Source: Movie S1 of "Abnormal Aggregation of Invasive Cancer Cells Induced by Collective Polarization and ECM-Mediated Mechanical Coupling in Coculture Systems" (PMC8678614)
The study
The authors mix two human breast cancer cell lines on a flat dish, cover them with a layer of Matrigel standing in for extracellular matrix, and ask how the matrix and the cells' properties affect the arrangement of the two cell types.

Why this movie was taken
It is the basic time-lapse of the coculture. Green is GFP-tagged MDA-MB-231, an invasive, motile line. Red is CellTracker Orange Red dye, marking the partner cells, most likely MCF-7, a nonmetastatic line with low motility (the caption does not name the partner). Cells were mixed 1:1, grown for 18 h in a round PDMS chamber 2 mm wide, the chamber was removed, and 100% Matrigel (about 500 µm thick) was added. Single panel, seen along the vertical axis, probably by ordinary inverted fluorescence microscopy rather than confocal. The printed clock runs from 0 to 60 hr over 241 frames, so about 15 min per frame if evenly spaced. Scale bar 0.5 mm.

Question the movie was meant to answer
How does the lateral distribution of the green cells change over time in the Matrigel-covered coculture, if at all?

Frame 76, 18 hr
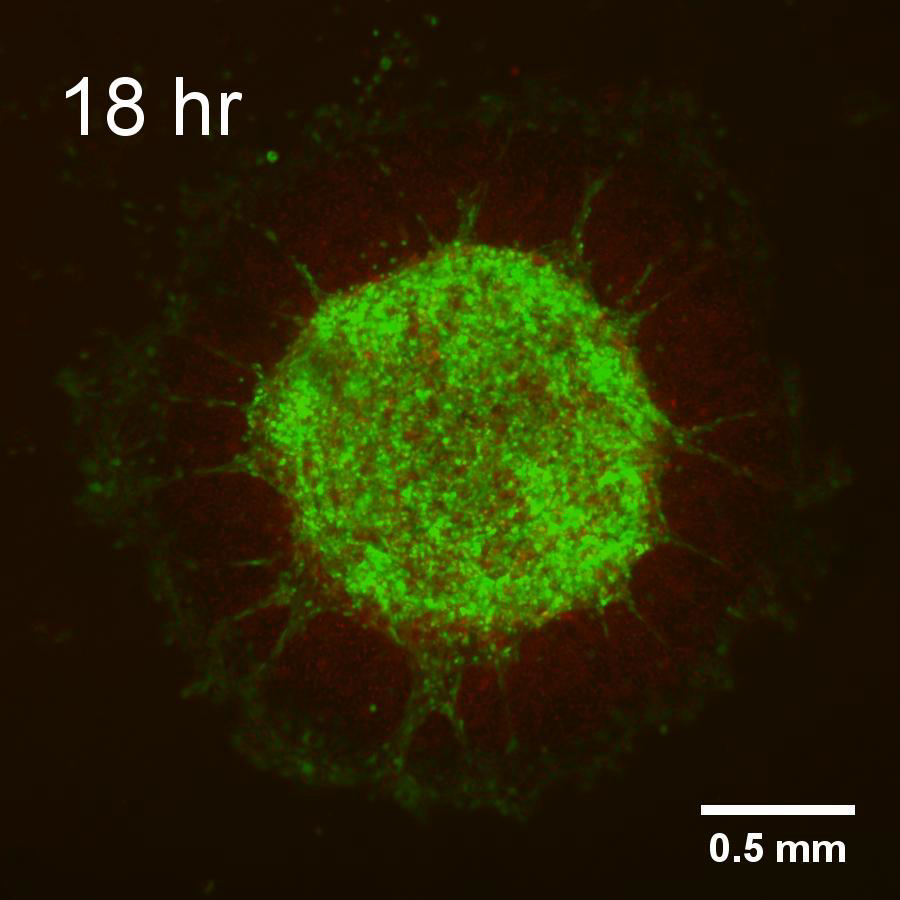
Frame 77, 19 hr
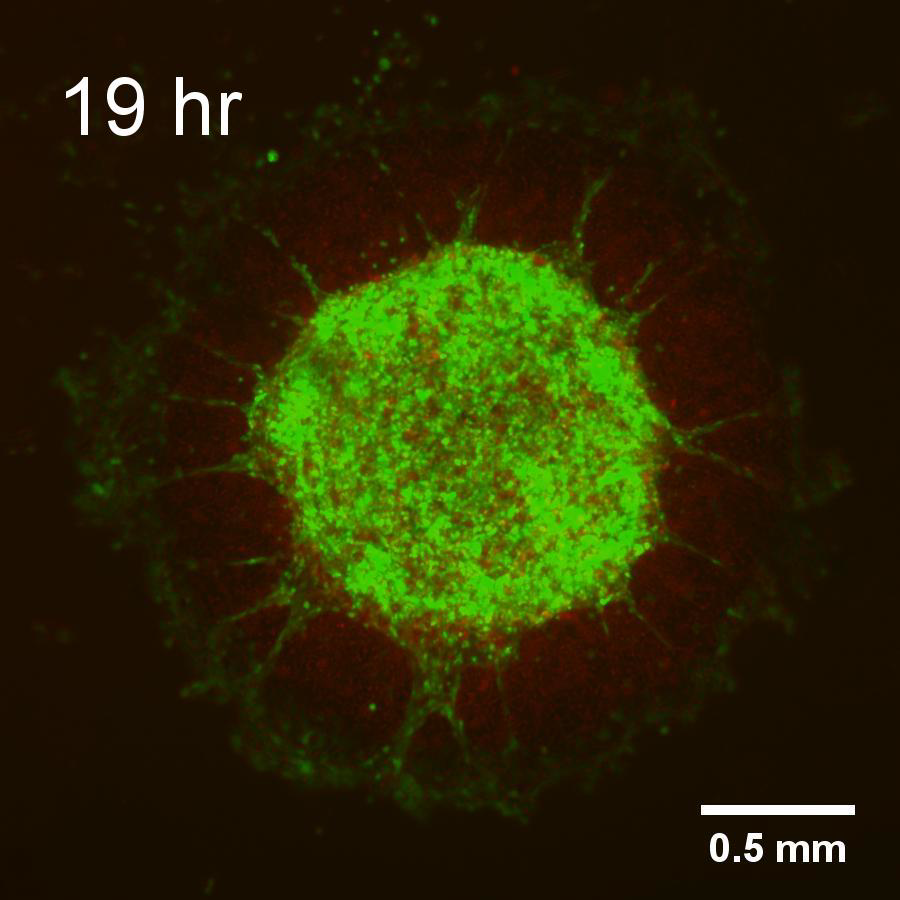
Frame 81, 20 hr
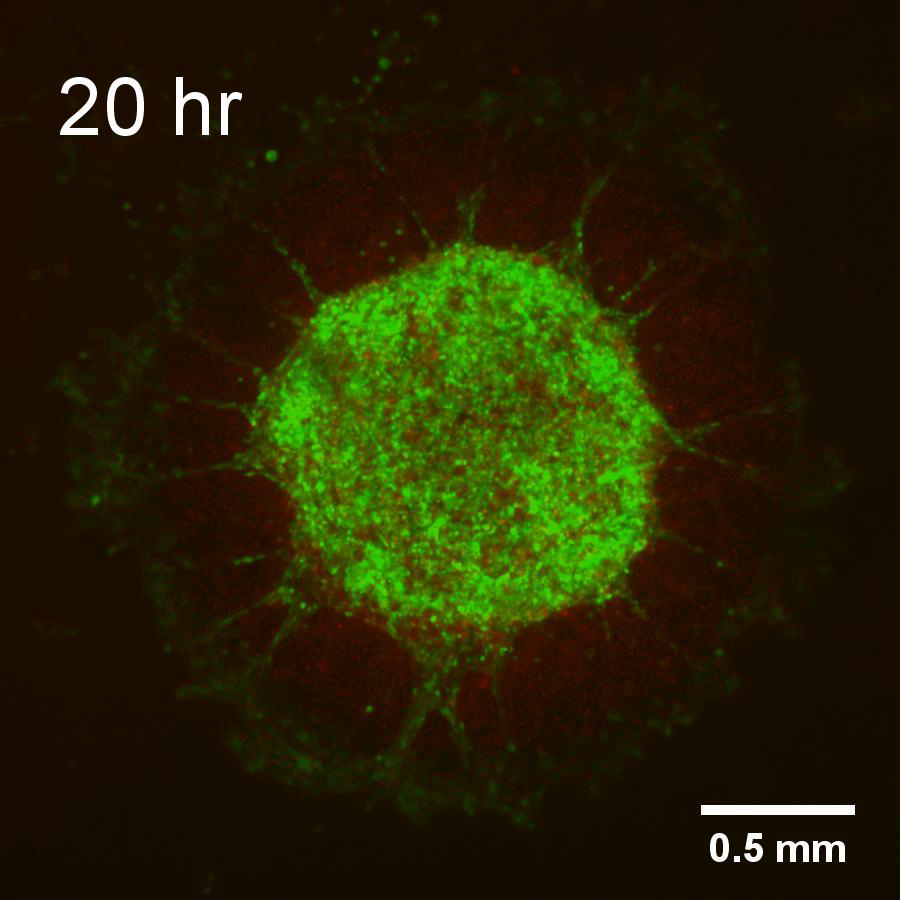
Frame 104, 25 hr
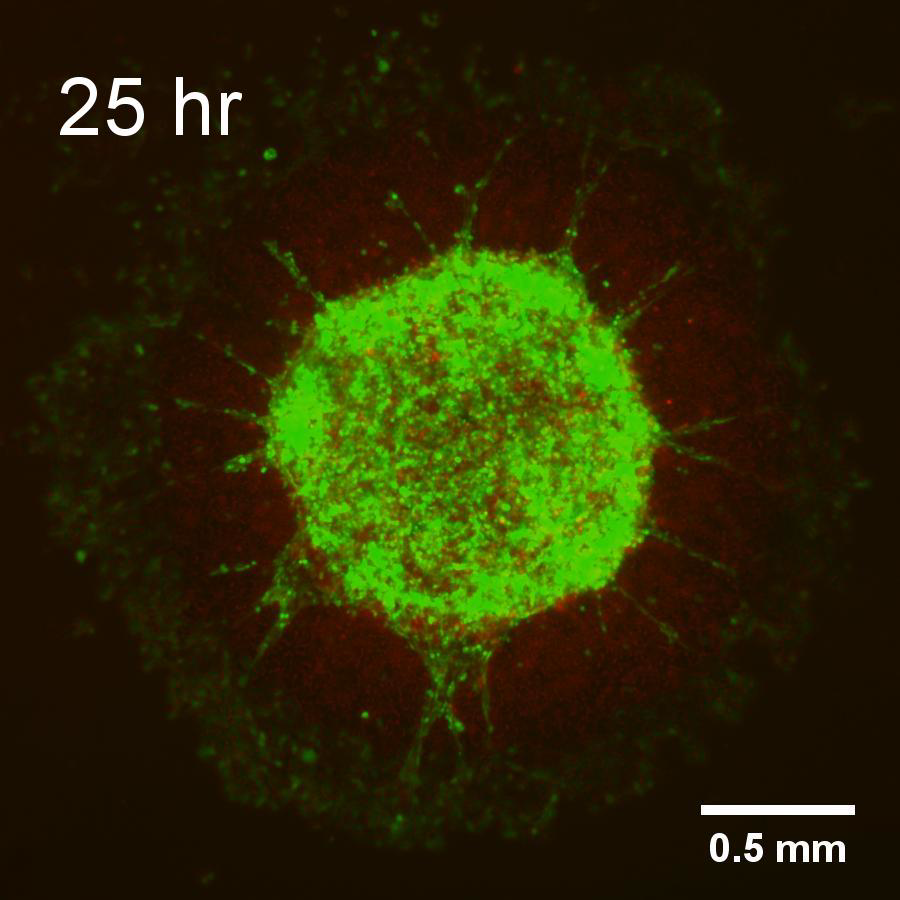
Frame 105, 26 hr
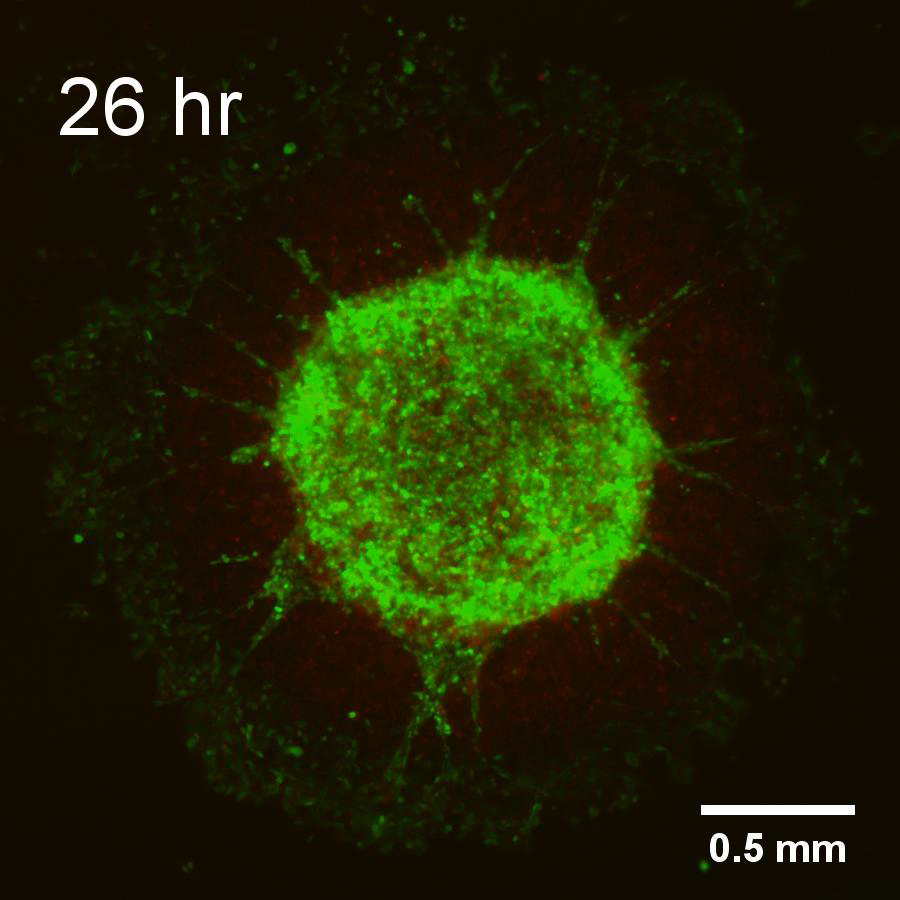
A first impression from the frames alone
Core contraction stalls for roughly half a day, then restarts after a dish-handling event. Seen: the core narrows quickly to about 13 hr, stays near 1.25-1.3 mm from 18 to 31 hr, then contracts again to about 0.85 mm. Between frames 104 and 105 the view rotates and the background drops, so the dish was probably handled. Contraction resumes several hours later. A simple relaxation to balance should not restart. Inference: candidates are a medium change or serum pulse, failure of weak anchors, gel softening by proteolysis, or loss of traction beneath the core.

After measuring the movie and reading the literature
Cell cluster shrinking slows, then speeds up
In one movie, a disc of invasive breast cancer cells under a gel almost stopped shrinking for several hours and later shrank faster than before, but a disturbance of the dish falls inside the slow period, so the movie cannot say what restarted it.

What restarts the shrinking cannot be settled: no replicate without handling, no acquisition log and no height or force data are available. What can be settled is the time course of one disc.

Green MDA-MB-231 cells gather under Matrigel into a disc. By a gain-tolerant edge it narrows from 1.52 mm to 1.26 mm by 18 h, is still 1.235 mm at 26 h, then falls to 0.79 mm at 60 h. Because camera gain steps several times, I also registered core texture between frames, which needs no threshold and recovers imposed 0.1-0.3% scale changes. The core contracts at about 1.3 %/h near 5 h, 0.1-0.2 %/h at 16-24 h, 1 %/h by 31 h and 2.5-3 %/h at 50-54 h. The slow-down is real in 1 of 1 movie covering the period, but it is a gradual dip, not a flat plateau.

Frames 104/105 do hold a disturbance: a 3.2 degree turn and a background drop, then a small expansion shared by core and surroundings, as refocusing, warming or gel recoil might give (inference). Did it restart contraction? The measures disagree. Strain fits turn at 23.5-23.75 h for the rim and 18.5-23.25 h for the core, slightly before it, but most of their intervals include it. Diameter stays slow until about 29-30 h, after it, as the first reader said.

Movie S3, the one comparable sample, does not stall: it contracts at about 0.9-1.2 %/h over 18-24 h, with no visible jump. So the stall is not fixed in this culture, and contraction can speed up without an evident disturbance. S3 ends at 24.5 h and cannot test the restart. S2 could not be measured.

I favour two overlapping stages, gathering and then compaction of a thickening disc. The authors' legend names two steps, merging and then cluster shrinking, and Fig 2h has a cluster length that plateaus near 24 h, though that is not disc diameter. The rim brightens relative to the centre during the stall (1.23 to 1.63), but it was already brightening during fast contraction (0.96 to 1.18), so this is weak support. Refeeding, proteolysis or anchor failure remain open; the MMP inhibitor slowed aggregation but was not timed to this window.

Hours are uncertain: the supplement's 10 min per image gives 40 h, not the printed 60 h. Images of Figs S1-S8 could not be displayed.

Overall: a real near-stall in one disc, between two stages the authors already describe, confounded by handling.

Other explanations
1. Handling or refeeding (medium, serum, temperature) triggered the restart, about 30%. For: a real disturbance at 25.75-26 h; core rate -0.3 %/h at 27-28 h, -0.7 at 28-29 h, -1.0 by 31 h; diameter stays slow until about 29-30 h. Against: best strain fits turn slightly earlier, though their intervals include handling; the rate rises slowly for a day; S3 speeds up without a jump. Methods mention no mid-run medium change. Cannot be excluded.
2. Gel softening by proteolysis, or anchor failure, about 15%. For: the paper's MMP inhibitor slowed aggregation. Against: no gel or anchor readout in S1, and the inhibitor was not tied to this window. It could also start stage two.
3. Display or segmentation artefact, about 4%. Texture registration shows the same dip; fixed-threshold diameters do jump with gain, and some pixels saturate.
4. Uneven time base, about 3%. The supplement says one image per 10 min (about 40 h for 241 frames), the clock says 60 h. An evenly wrong clock cannot make a dip, and the ring outside the core kept moving outward at about 0.7 %/h during the stall.

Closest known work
Nearest: PMC8678614 (source, opened): same experiment, two steps and an Lc plateau near 24 h. Left as new: only the continuous rate curve with its near-stall and faster second phase, in one disc.
PMC6590889 (opened passages): MDA-MB-231 aggregate and coalesce in Matrigel over 192 h, sped up by fibroblast factors including MMPs; same cells and gel, no stall or restart in passages read.
PMC13768457 (opened passages): MDA-MB-231 aggregates compact before invading basement membrane extract; small aggregates, no pause in passages read.
PMC10449797 (opened passages): platelet clot contraction has lag, active and final phases; multi-phase contraction is known, but not stall then faster restart.
PMC10008632 (abstract opening only): smooth muscle sheets turn into 3D clusters through contractility.
PMC1318462 (abstract opening only): serum increases fibroblast gel contraction; makes a refeeding effect plausible only.

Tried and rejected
Fixed-threshold diameters jump with camera gain; replaced by half-maximum, steepest edge and registration. First script gave no output, the parallel one ran out of memory; rerun serially. S2 width failed as green fades. S3's narrow-mask dip at 10-14 h was not counted as a repeat because a wider mask removes it. Integrated brightness was not used as cell mass. Rim/centre ratio was not measured in S3. Source text was opened in the same batch as the first measurements, so measurement was not blind to it. Literature: 8 searches of open PMC titles and abstracts only.

